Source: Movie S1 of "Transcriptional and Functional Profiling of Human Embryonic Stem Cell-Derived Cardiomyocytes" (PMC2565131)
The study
The authors differentiate human embryonic stem cells (H9 line) towards heart muscle cells, compare gene expression between stages with microarrays, record the cells' electrical activity, and transplant them into injured mouse hearts. Cell aggregates are grown in suspension without bFGF for 9 days to form embryoid bodies, then plated on gelatin in medium with 20% serum. Cardiomyocytes are later enriched by dissociation and Percoll density gradient.

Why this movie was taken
It is part of the basic description of the differentiation, showing a whole embryoid body before dissociation and Percoll enrichment; companion movies show cells at other stages. It is a single greyscale view that looks like transmitted light, with no fluorescent marker visible. The age of this embryoid body, whether it carries the reporter gene used elsewhere in the paper, the frame interval, the playback speed and the scale are not stated. No clock or scale bar is printed.

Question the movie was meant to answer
Does the embryoid body show any movement of its own, and if so, where and with what pattern in time?

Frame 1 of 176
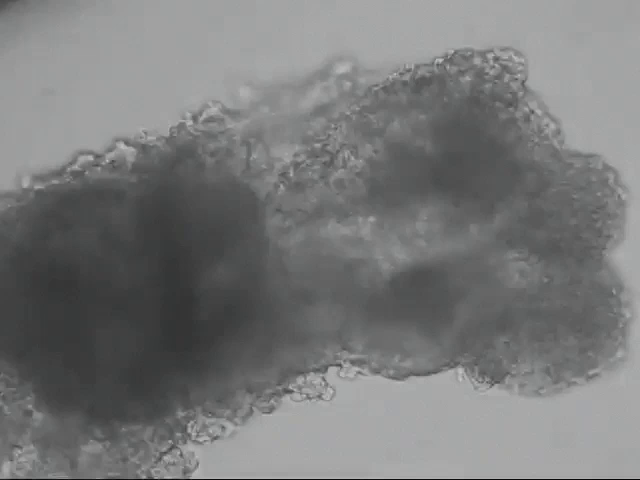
This embryoid body is a multicellular aggregate of differentiating human embryonic stem cells, in which derivatives of several germ layers normally arise side by side. Removing bFGF releases the cells from pluripotency, and some mesoderm goes on to become cardiomyocytes. In other hESC cultures these immature cardiomyocytes depolarise spontaneously; calcium enters, is amplified by release from internal stores and drives actin-myosin sliding, while gap junctions pass the impulse to neighbours, so that a patch can beat as one and drag passive tissue with it. The movie asks whether this body does so, where, and how regularly.

The tissue is thick and uneven. Transmitted light barely crosses the dense mass at one end, where many cell layers are probably stacked, whereas the opposite end spreads into thinner, rounded lobes with two denser patches behind them. Loosely attached, rounded cells fringe much of the border, perhaps shedding or dying, while the lobes keep a smoother, more cohesive edge. Density alone cannot identify cardiomyocytes, since no marker is visible and sarcomeres are not resolved. A single frame also cannot say whether the tissue is relaxed or contracted, so this shape serves only as the reference. Rhythmic, repeated deformation would indicate beating; a uniform shift of the whole body would suggest drift.

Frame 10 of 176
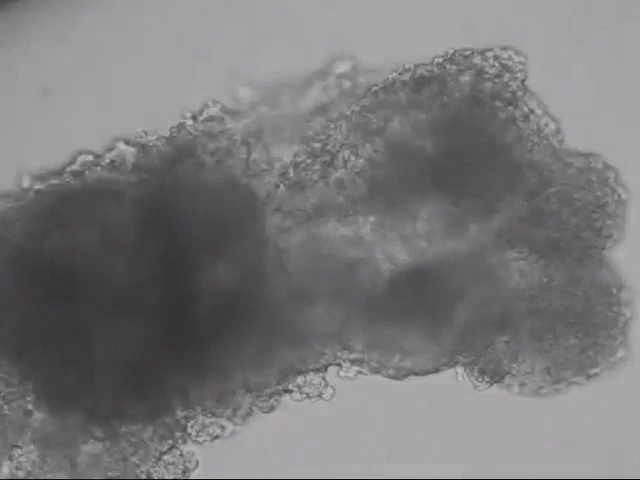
The embryoid body shows no contraction over this interval, only a very slight settling at its lobed end. During the first few frames the terminal lobes and the pale tissue between the dense patches ease back by less than a thousandth of the field's width, then hold still. The dense mass and the fringe cells beside it do not share the movement. The slight overall change in tone affects empty medium as well as tissue, so it is not a sign of thickening.

The settling could be the last of a passive recoil from a contraction before the recording began, but it is too small to read alone. If this body contains beating cardiomyocytes, they are probably between beats. In other hESC-derived cardiomyocytes, this is when calcium has been pumped back into stores and out of the cell, cross-bridges are detached, and pacemaker-like cells drift slowly toward threshold. The stillness fits equally well with tissue that has no working cardiomyocytes, or a patch too small or too deep to move what is visible. Because the frame interval is unknown, the pause cannot be timed.

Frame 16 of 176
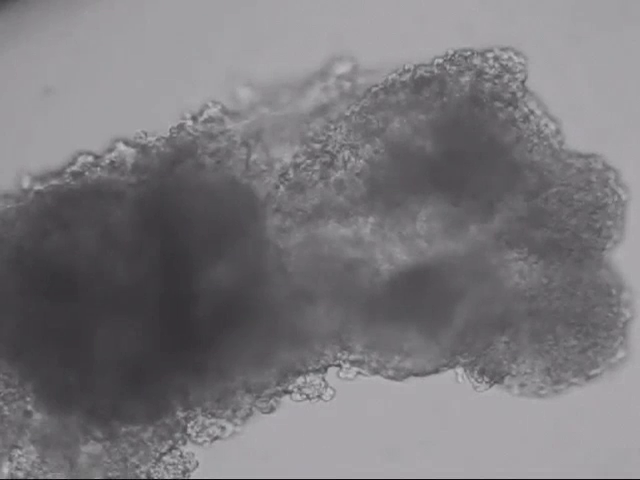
The embryoid body still shows no resolvable contraction. In the upper lobe, the dense patch keeps its outline, its distance from the lobe's edge and its gap from the second dense patch, and the rounded cells along the border are not pulled inward. The granular cell texture beside that patch looks crisper, but without matching displacement this could simply be image coding or a tiny focus change, so it is not evidence of shortening.

An active cardiomyocyte patch would be expected to pull neighbouring tissue through cell adhesions and matrix, with strain greatest near the patch and fading with distance. No such gradient appears here. The result extends the quiet phase without separating a long diastolic pause from absence of beating tissue, or from contractions too weak to deform so thick an aggregate. Slower processes such as growth or cell spreading may also be too gradual to register over so few frames.

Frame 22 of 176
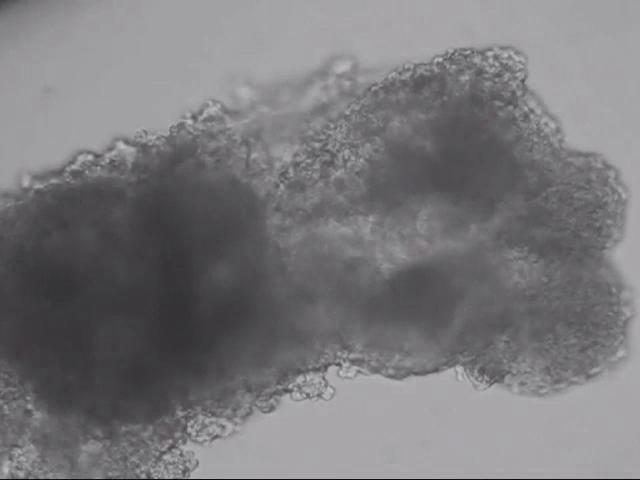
The embryoid body remains mechanically quiet, with no resolvable contraction in the lobed end. The lower dense patch, the paler band beside it and the small cell cluster on the nearby border keep their spacing. The cleft between the terminal lobes neither narrows nor springs open. Slight differences in cell texture do not develop into a coherent pull and release.

A beat shorter than the whole interval could be missed by comparing only its start and end, but no such excursion appears in the recorded frames between them. Any working cardiomyocytes here are therefore either relaxed throughout or generating too little force to deform the surrounding tissue visibly. The continued stillness makes very rapid, strong beating in the visible lobes unlikely if playback is near real time. It does not exclude slow or intermittent firing, or beating hidden within the opaque mass.

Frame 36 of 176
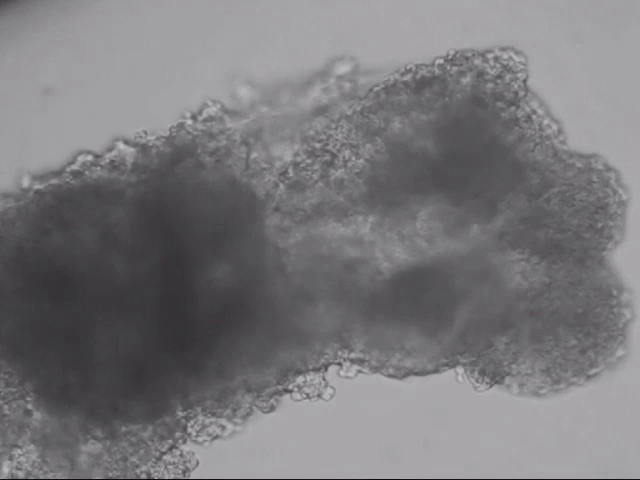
The embryoid body begins to contract at the very end of this interval, after lying still until about frame 33. Within two or three frames the upper lobe's top border moves inward, the upper dense patch and the adjoining flank slide together toward the terminal lobes, and the tissue at the cleft shifts toward the lower lobe. The fringe cells beside the thick mass hardly move. Different parts of the body therefore move in different directions and by different amounts, which drift or camera shake would not produce.

An abrupt start after a long rest, reaching several regions within a frame or two, is what electrically coupled cardiomyocytes would give: a spontaneous depolarisation passes through gap junctions, calcium rises in many cells almost together and their myofibrils shorten. Passive cells attached to them are dragged along, so moving tissue is not necessarily the tissue that is shortening. The cardiac origin is inferred, since no marker or voltage is recorded. Whether the movement reverses and repeats will decide if this is a beat.

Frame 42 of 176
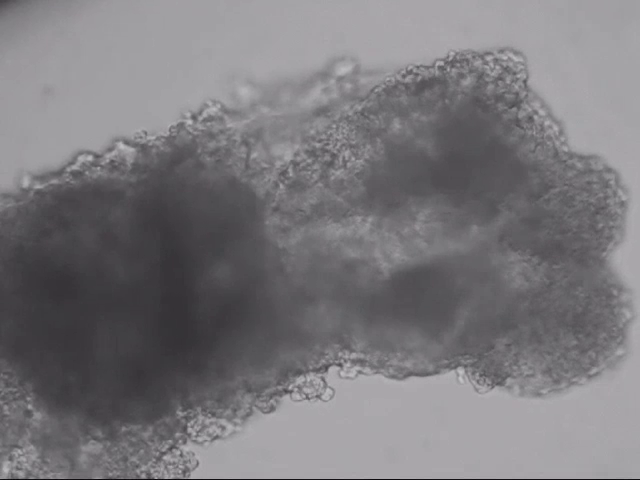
The contraction grows to its peak over this interval. By frame 42 the upper lobe's flank and dense patch have moved toward the terminal lobes by about half a percent of the field's width, the top border has been drawn inward nearly as far, and the cell cluster on the lower border has been pushed outward. The terminal lobes on both sides of the cleft are compressed, while the tissue between the two dense patches is pulled apart, with its paler part moving toward the thick mass. The fringe beside that mass stays almost still.

This gradient is what a contracting patch embedded in passive tissue should impose. The compressed terminal lobes and upper rim are the likeliest places for shortening cardiomyocytes, and the tissue between the patches probably yields and stretches. A compressed region in a flat projection could also be tilting or thickening out of the focal plane, so the site of force is only suggested. The slowing of the movement as it nears its peak fits calcium release and cross-bridge cycling reaching their maximum.

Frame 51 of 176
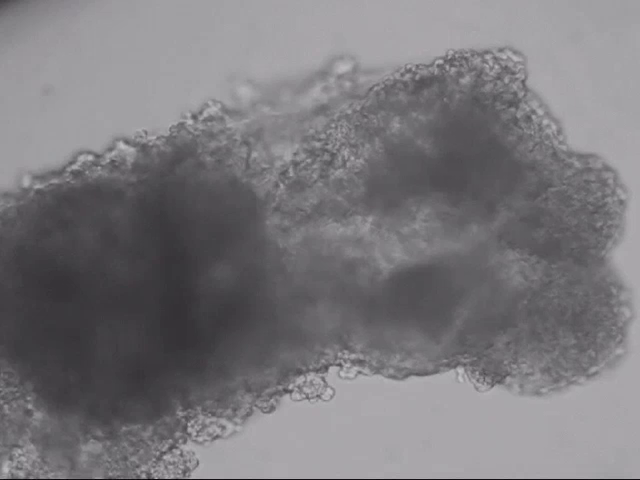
The embryoid body passes the peak of its contraction and starts to relax. The upper flank and dense patch give back well over half of their movement by frame 51, and the top border follows a little later. The lower lobe and the pale tissue between the dense patches lag behind: they are still being drawn toward the thick mass and reach their furthest point only around frames 47 to 51.

Return of the upper lobe is what relaxation requires: calcium is pumped back into stores and out of the cells, cross-bridges detach, and stretched matrix and neighbours pull the tissue back. The delay in the lower lobe could mean that its cells are excited or relax later, or that softer, more passive tissue follows the pull slowly. The movement alone does not separate these. An inward pull followed by recoil makes a complete twitch the best reading, although a single twitch cannot yet show a rhythm.

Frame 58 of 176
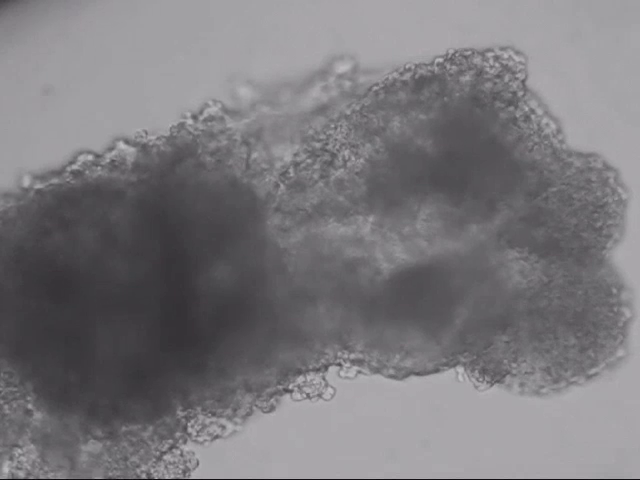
The embryoid body continues to relax. The upper flank and top border return most of the remaining way, and the lower lobe and the pale tissue between the dense patches now recoil too, moving back from the thick mass toward the terminal end. By frame 58 each region lies only a small fraction of its peak movement away from rest, and the return is slowing.

The slow final approach, against the abrupt start of the contraction, is the asymmetry expected of heart muscle tissue. Force rises quickly once calcium is released, but falls only as calcium is removed and the strained tissue recoils. In single human iPS-derived cardiomyocytes measured from video, relaxation likewise usually lasted longer than contraction (PMC3984432). Here, passive tissue around the active cells probably lengthens the tail further. The body has now moved and returned once, and a second contraction is needed to show that it beats.

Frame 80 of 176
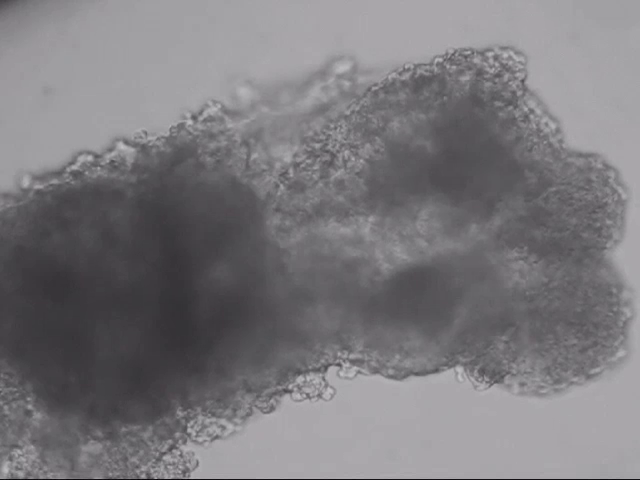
The embryoid body finishes relaxing and then rests. For roughly the first ten frames the top border, the terminal lobes and the pale tissue between the dense patches creep the last short distance back to their pre-contraction positions. From about frame 70 they hold those positions. The pale band beside the lower patch becomes fainter in the last frame without its surroundings moving, so this is not shortening.

The tissue returns to the same shape it had before contracting, so the movement was elastic and reversible. Slow spreading, growth or tearing would have left a lasting change. Cardiomyocytes would now be in the diastolic phase, with calcium low and cross-bridges mostly detached, while any pacemaker-like cells among them depolarise slowly toward threshold. The rest has already lasted at least ten frames, so contraction and relaxation fill only part of the cycle, if there is a cycle. A repeat from this same resting shape would establish beating.

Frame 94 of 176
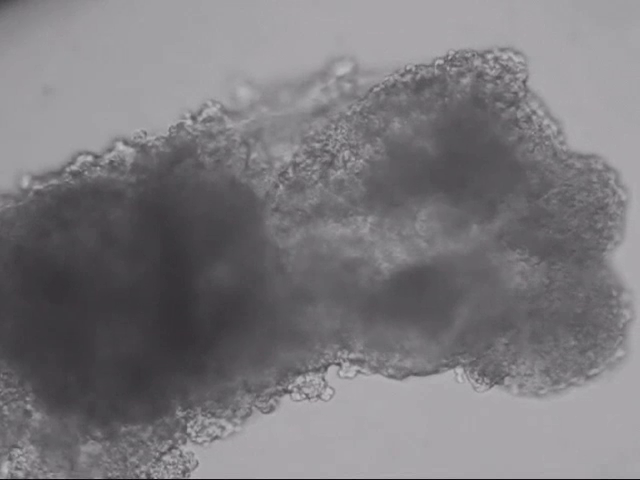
A second contraction begins at about frame 92, after the embryoid body has rested through most of this interval. By frame 94 the upper lobe's top border is moving inward, its flank and dense patch are sliding toward the terminal lobes, and the tissue at the cleft has moved toward the lower lobe. The cell cluster on the lower border is just beginning to follow. The fringe beside the thick mass moves only slightly.

The same tissue starts to move in the same directions as before, about 58 frames after the first onset. That repetition makes spontaneous beating the strongest explanation: a coupled group of cardiomyocytes has probably reached threshold again and set off another wave of calcium release and shortening. The almost simultaneous start across the lobed end suggests that excitation spreads quickly compared with the frame interval, or that one active area pulls the rest mechanically. Two beats give a single interval, so its regularity is still untested.

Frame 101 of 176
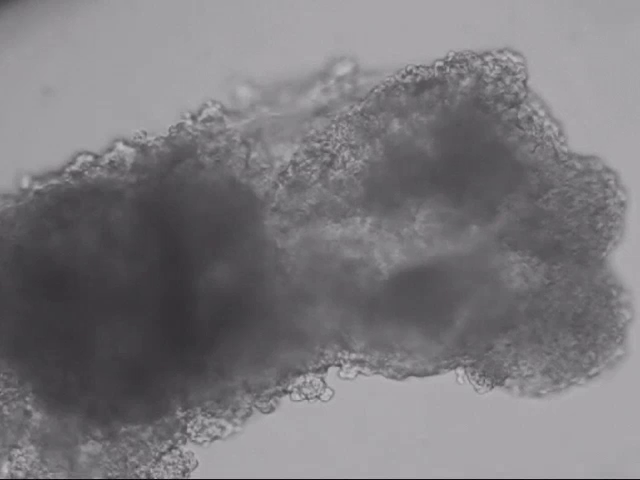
The second contraction reaches its peak near frame 101. The upper flank and dense patch have moved about half a percent of the field's width toward the terminal lobes, and the top border is drawn in almost as far. The lower border cluster is displaced outward, the terminal lobes are compressed on both sides of the cleft, and the tissue between the dense patches is stretched. The darker, sharper cell outlines along the flank accompany this movement, so cells there are probably also tilting or shifting through focus.

The size and pattern closely match the first peak. The same coupled cells therefore probably fire each time and pull against the same passive tissue. The compression around the cleft shows that the lower lobe takes part, so the movement is not confined to the area round the upper patch. Whether the lower lobe contains its own shortening cardiomyocytes or is squeezed by its neighbours cannot be told from displacement alone.

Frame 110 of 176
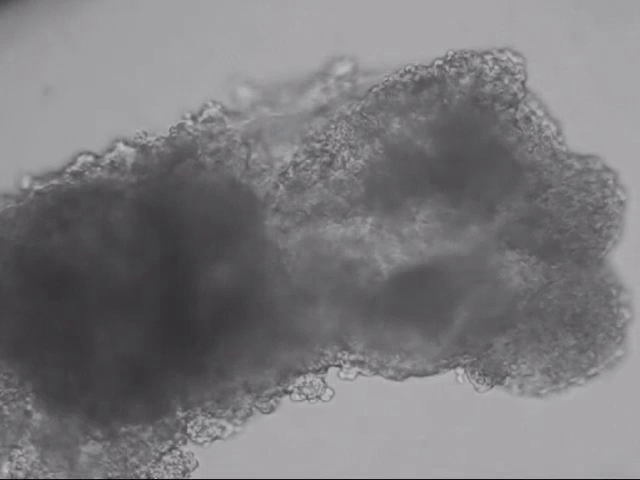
The embryoid body relaxes from its second contraction. By frame 110 the upper flank and dense patch have recoiled by more than half and the top border by about half, and the cleft tissue is moving back too. The pale tissue between the dense patches and the lower lobe again lag, reaching their greatest pull toward the thick mass at about frames 106 and 108, while the upper lobe is already returning.

The lag repeats the order seen in the first beat, so it belongs to the tissue and is not chance. Later electrical arrival could cause it, but so could passive, viscous tissue that keeps moving after the active cells begin to release their tension. Another possibility is that relaxing tissue is stretched by neighbours that are still shortened. In sheets of human iPS-derived cardiomyocytes, the order of mechanical contraction also did not simply follow the order of excitation (PMC7511828), so the lag should not be read as a conduction time.

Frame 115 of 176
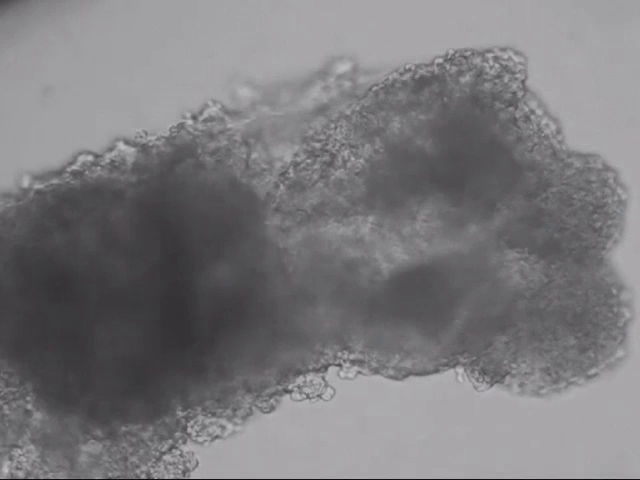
The embryoid body relaxes further from its second beat. The top border and flank of the upper lobe move outward again, and the lower border cluster, the lower lobe and the pale tissue between the dense patches also recoil. By frame 115 most of the movement has been recovered, leaving a small offset from rest. The fringe beside the thick mass stays in place, so this is local recoil and not drift.

Active cardiomyocytes would by now have cleared most of their calcium and released most cross-bridges, leaving elastic recoil of matrix and passive cells to restore the shape. All these regions are now returning, whereas the onset was concentrated around the upper lobe and cleft. The late phase therefore looks like passive recovery of the whole lobed end more than the work of any one patch.

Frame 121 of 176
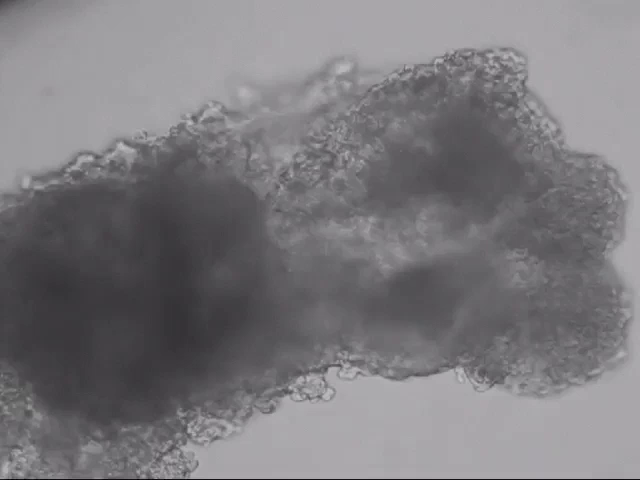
The embryoid body completes most of the last part of its relaxation, with no new contraction. The upper lobe's border, the terminal lobes and the pale tissue between the dense patches creep back toward rest by a tiny remaining distance, and the lower border cluster does the same. In the last frame cell texture is abruptly redrawn across both lobes, the dense mass and the fringe without matching displacement. A contracting patch would move nearby tissue most, so this change is an image-coding refresh and not a twitch.

The slow tail again contrasts with the abrupt start of each beat. It probably reflects the remaining cross-bridges detaching and soft, viscous tissue recovering its shape. The cardiomyocytes should now be returning to the resting phase in which pacemaker-like cells drift toward their next discharge. The first beat was followed by a clear rest, and the second is heading into the same phase.

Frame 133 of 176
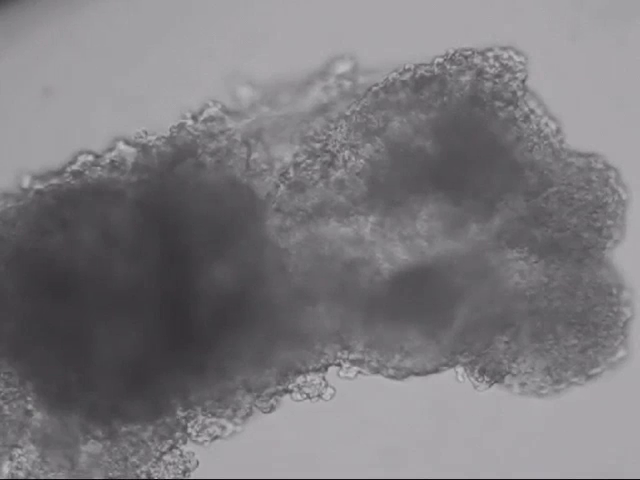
The embryoid body settles fully and then rests between beats. The last small offsets at the top border, flank and terminal lobes disappear in the first several frames, after which the lobes hold the same shape as before the second contraction. The pale cluster behind the cleft keeps its place between the dense patches, and the band beside the lower patch keeps its angle. Fine cell texture softens by the last frame without displacement, so this gives no sign of contraction.

The repeated return to one resting shape shows that neither beat left lasting deformation. Cardiomyocytes in this phase would have low calcium and detached cross-bridges, while a pacemaker current and leak of calcium from stores are candidates for driving the slow approach to threshold. If the interval between the first two onsets is typical, the tissue should stay quiet for some frames yet. The pause still cannot be given in seconds because the frame interval is unknown.

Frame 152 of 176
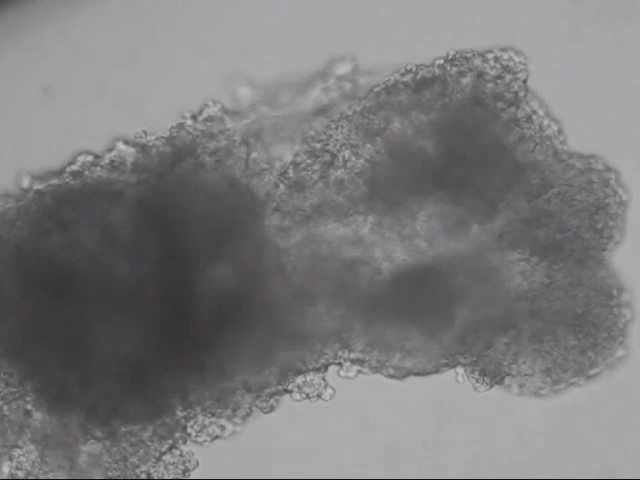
A third contraction begins at about frames 150 to 151, after a rest through most of this interval. By frame 152 the top border of the upper lobe has moved inward, its flank and dense patch have slid toward the terminal lobes, and the cleft tissue has shifted toward the lower lobe. The lower border cluster is starting to be pushed outward. The fringe beside the thick mass moves very little.

The onset again comes about 58 frames after the previous one, so two successive intervals agree to within about a frame. Such regularity fits a stable pacemaker: one group of cells probably depolarises spontaneously at a steady rate and recruits its neighbours through gap junctions. Several competing pacemakers would more likely give uneven intervals or changing directions of pull. The cardiac identity and the electrical trigger remain inferences, but regular, reversible and directionally consistent movement is difficult to explain by growth, drift or cell crawling.

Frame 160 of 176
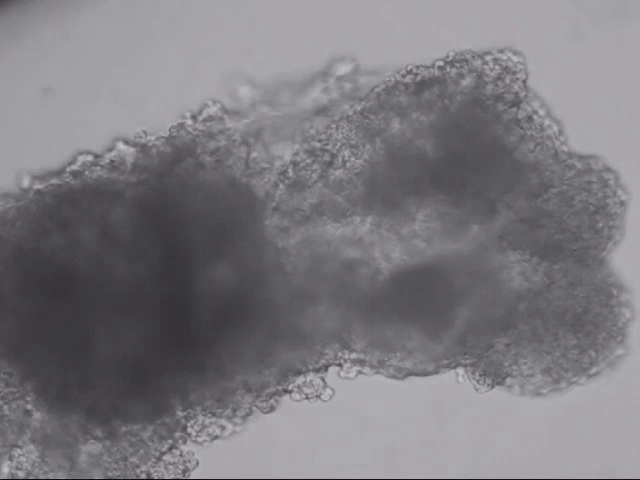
The third contraction peaks and is still largely held at the end of this interval. The upper flank and dense patch reach their greatest movement toward the terminal lobes at about frames 155 to 159, and the top border is fully drawn in by about frame 159. The terminal lobes are compressed around the cleft, and the lower border cluster is pushed outward. The pale tissue between the dense patches is still moving toward the thick mass as the upper lobe levels off.

The amplitude and pattern match the two earlier beats to within a few tenths of a percent of the tissue's size, so the active cells probably contract as a fixed, coupled group. The darker cell outlines along the flank return with the movement, consistent with cells tilting or lifting through focus. The tissue between the dense patches is again pulled apart, as expected of a compliant or inactive region loaded by contracting neighbours, although later activation could contribute.

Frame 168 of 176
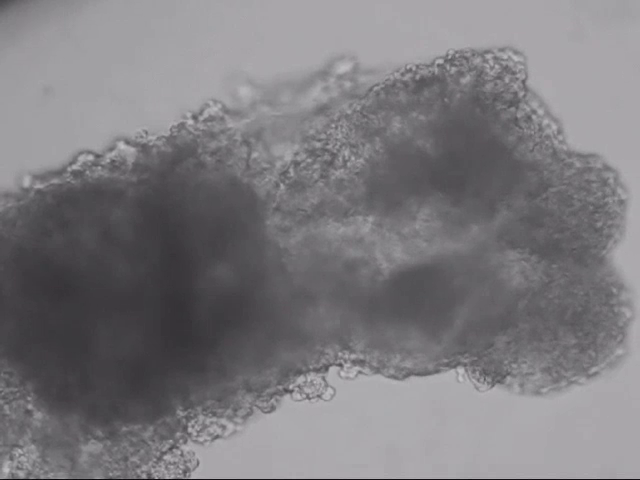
The embryoid body relaxes from its third contraction. The cleft tissue, upper flank and dense patch have recoiled by half by about frames 163 to 166 and the top border by about frame 167. The lower lobe is pulled furthest toward the thick mass only around frame 167, and the pale tissue between the dense patches peaked a few frames earlier. This is the third time that the upper lobe and cleft have led and these two regions have lagged.

Falling calcium and detaching cross-bridges in the active cells would release the upper lobe first, with passive or later-activated tissue following. Such repeatability supports a fixed active area and a fixed mechanical load around it. In the last two or three frames the whole body, including the distant fringe, also begins to shift slightly in one direction. That shift carries no local strain and is not part of the beat.

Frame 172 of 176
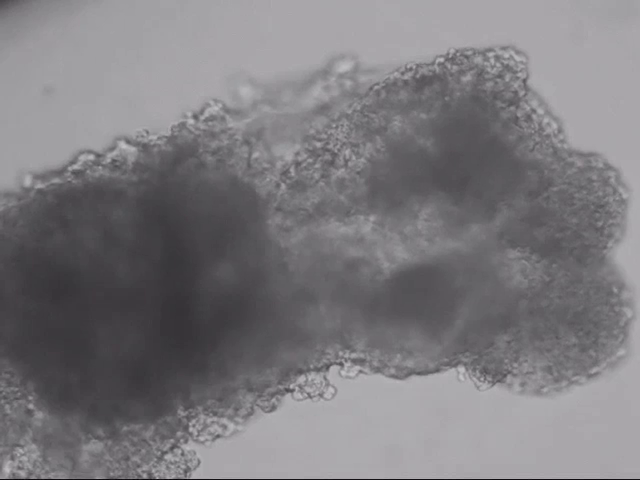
The embryoid body continues to relax, with no new contraction. Relative to the thick mass, the upper flank and top border give back most of their remaining movement, and the lower lobe and the pale tissue between the dense patches are recoiling too. Over the same frames the whole body moves sideways by about a sixth of a percent of the field's width, with the distant fringe moving as far as the lobes.

The two movements have different causes. The recoil differs from region to region, as expected when stretched matrix and passive cells restore the shape after cross-bridges detach. The common shift leaves distances within the tissue unchanged, so contraction cannot produce it, and a small stage movement or sliding of the whole body is more likely. The relaxation follows the course of the earlier two beats, and the three onsets, about 58 frames apart, already make regular beating the best reading.

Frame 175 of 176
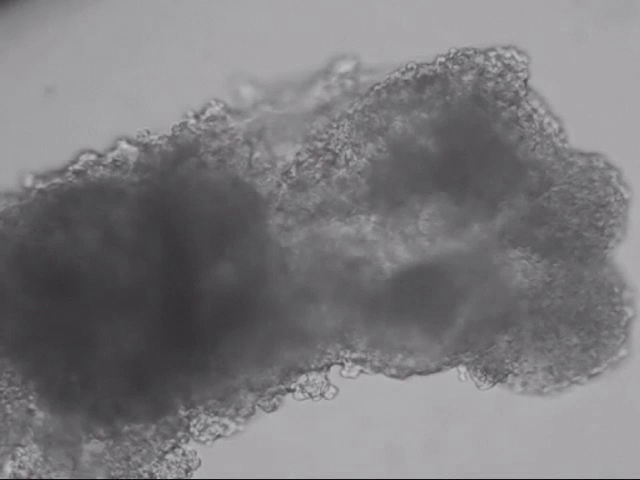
The embryoid body ends the recording late in relaxation, close to its resting shape, with no fourth contraction. Small offsets remain in the lower lobe and the pale tissue between the dense patches, which lagged in every beat, while the upper lobe is nearly back. The whole body keeps shifting sideways, the fringe moving as far as the lobes, so most of the apparent outward movement in these frames is not recoil. The sharper cell texture comes without local displacement.

Across the recording, the lobed end contracts three times, at intervals of about 58 frames, by about the same amount and in the same directions, and returns to one resting shape. Regular spontaneous beating by a coupled group of cardiomyocytes is the most likely cause. The movement involves the upper lobe, the tissue round the cleft and part of the lower border, with the thick mass and its fringe nearly still. A fourth beat would be due after the recording ends.

